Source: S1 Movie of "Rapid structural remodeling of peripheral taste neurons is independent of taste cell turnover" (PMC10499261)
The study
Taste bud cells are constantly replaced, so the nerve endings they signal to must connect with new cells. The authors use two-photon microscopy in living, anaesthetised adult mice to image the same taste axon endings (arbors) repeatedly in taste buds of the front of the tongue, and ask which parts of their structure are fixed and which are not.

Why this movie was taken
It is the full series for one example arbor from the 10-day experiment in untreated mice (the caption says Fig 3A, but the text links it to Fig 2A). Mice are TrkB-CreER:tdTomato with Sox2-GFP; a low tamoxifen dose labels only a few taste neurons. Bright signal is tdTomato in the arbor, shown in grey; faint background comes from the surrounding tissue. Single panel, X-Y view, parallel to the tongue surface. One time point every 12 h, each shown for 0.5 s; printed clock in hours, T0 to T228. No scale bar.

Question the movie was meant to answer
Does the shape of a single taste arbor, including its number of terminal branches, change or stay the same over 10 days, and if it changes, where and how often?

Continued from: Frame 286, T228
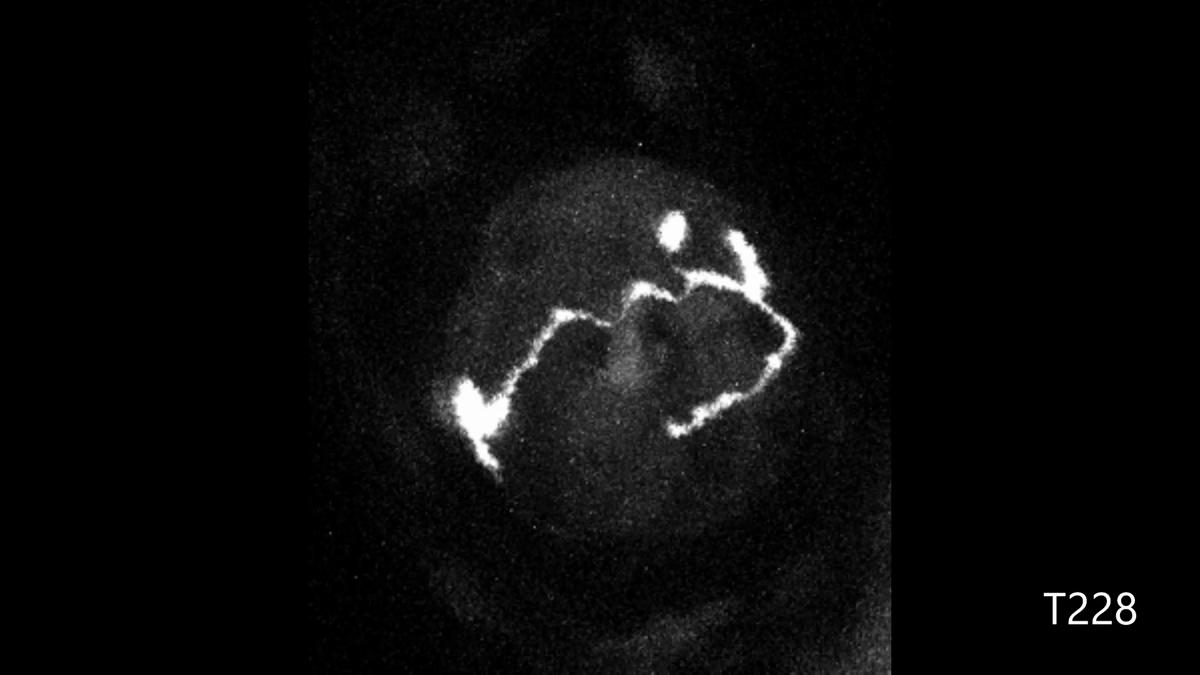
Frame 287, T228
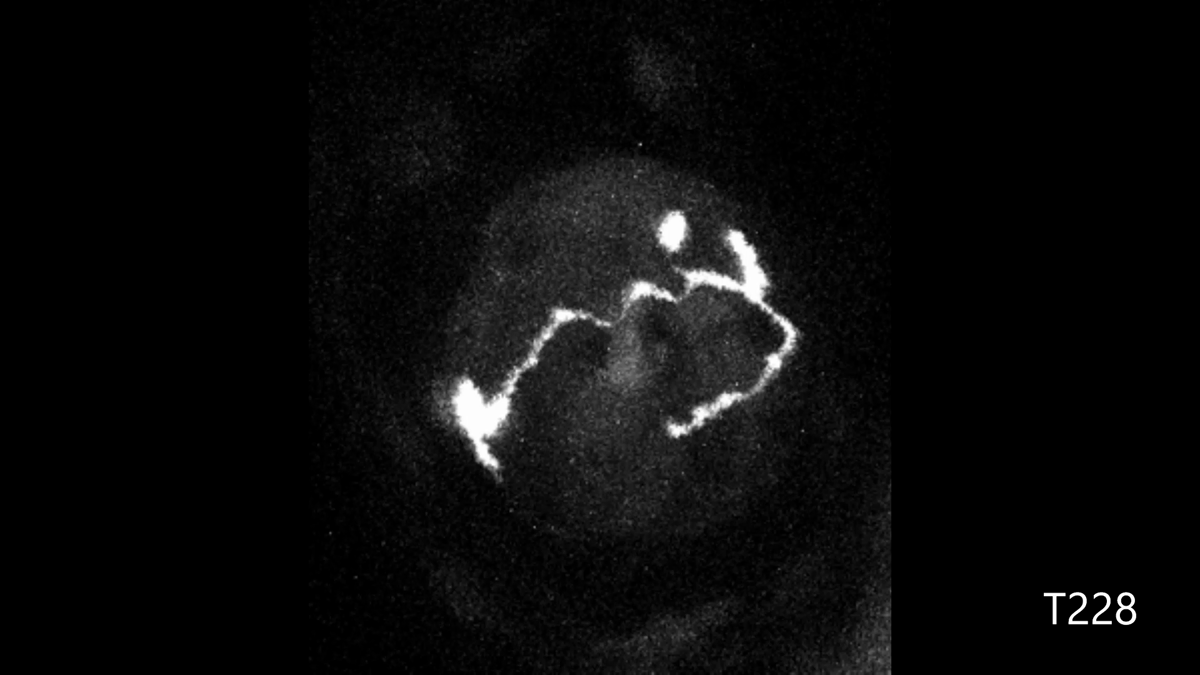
The arbor shows no change here because this is the same T228 time point held on screen: the clock has not advanced, and every branch, the isolated bulb and even the background grain match. No biological time has passed, so this is not evidence that the new branch near the bend or the bulb has stabilised. It also cannot settle whether the bulb is still joined to the axon by a stalk too thin to detect, or whether the thread-thin stretches of the linking process will refill, as a similar one did between T192 and T204.

The arbor's last recorded state is therefore a persistent backbone carrying side branches whose fate is unknown. Because the neuron was sampled only every 12 hours, sprouts that formed and withdrew between sessions would have been missed, so the visible gains and losses may underestimate its remodelling, even though tilt probably mimicked some of them.

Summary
A taste neuron keeps its cell body in a distant ganglion and sends an axon into the bud. From other work, its endings must find new partners as taste cells are replaced. In this arbor, the inner part of a linking process and a long, bent branch persist from T0 to T228, while other parts come and go.

The central branch disappears by T84, when another appears at the linking process. That newcomer reaches the bud margin by T96. The older edge mass has halved by T96 and is gone by T108, with the outer part of the linking process, so the edge of the arbor was not permanent scaffold. Because the axon must still enter from below, the newcomer probably holds the parent axon from T108 on, and its appearance may be partly a fibre leaning into view. Near the long branch's bend, two fine processes appear by T108. One thickens by T120, then apparently withdraws by T168. The long branch looks a third shorter at T180 but has its former length and end point at T192, so that retraction is doubtful. A bulbed branch appears by T204, and a thick one by T228.

Local cytoskeletal assembly and retraction probably produce these changes, although leaning upright fibres could mimic some.

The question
The arbor changes: it keeps an overall course while its side branches and endings are remodelled. The movie answers this partly. T0, T72, T132 and T228 show the persistent backbone. T72 to T84 (loss of the central branch), T84 to T108 (loss of the edge portion), T96 to T120 and T192 to T228 show the strongest changes. Roughly two visible ends at T0 and T180, three at T72 and T132, and four or more at T228 indicate that ending number varies. These are not true terminal counts, because one bright mass probably holds the parent axon and others may hide endings. Another taste arbor, imaged daily, also kept its basal branch point while terminal branches grew and retracted within 48 hours (PMC11642993).

Some change appears in most 12-hour intervals, but an exact rate is not secure: the X-Y view hides upright fibres, tilt moves them, and brief sprouts are missed. One arbor cannot show how typical this is or whether taste-cell turnover drives it.

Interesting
1. The axon repeatedly sprouts on the stretch before its bend (T108, T204, T228). The T108 and T228 branches arise at similar distances from the bend, but the T204 branch starts more than half as far again from it. This could be a favoured stretch, set by the axon's cytoskeleton or by nearby young taste cells, rather than one fixed site. Confidence is moderate for recurrence and low for cause. Mapping branch origins in 3D across many arbors, with newborn taste cells labelled, would test it.

2. From T36 on, apart from T180, the long branch ends within about a tenth of the bud's width of the same place, although its tip repeatedly changes shape; at T0 it ended slightly farther away. It may hold a long-lived partner, or pass between successive cells there. Confidence is fairly high for position and low for contact. Labelling individual taste cells, ablating the one at the tip, or electron microscopy of the imaged ending could distinguish these.

3. The bulb has no visible stalk at T228, although it had one at T216. The neuron may shed axon fragments, or the link may be too thin to detect. The bright body beside the backbone at T156, gone by T168, is weaker support, because faint signal still joined it to the backbone. Confidence in shedding is low. Hourly 3D imaging with a membrane label, plus labelled phagocytic cells, would test it.

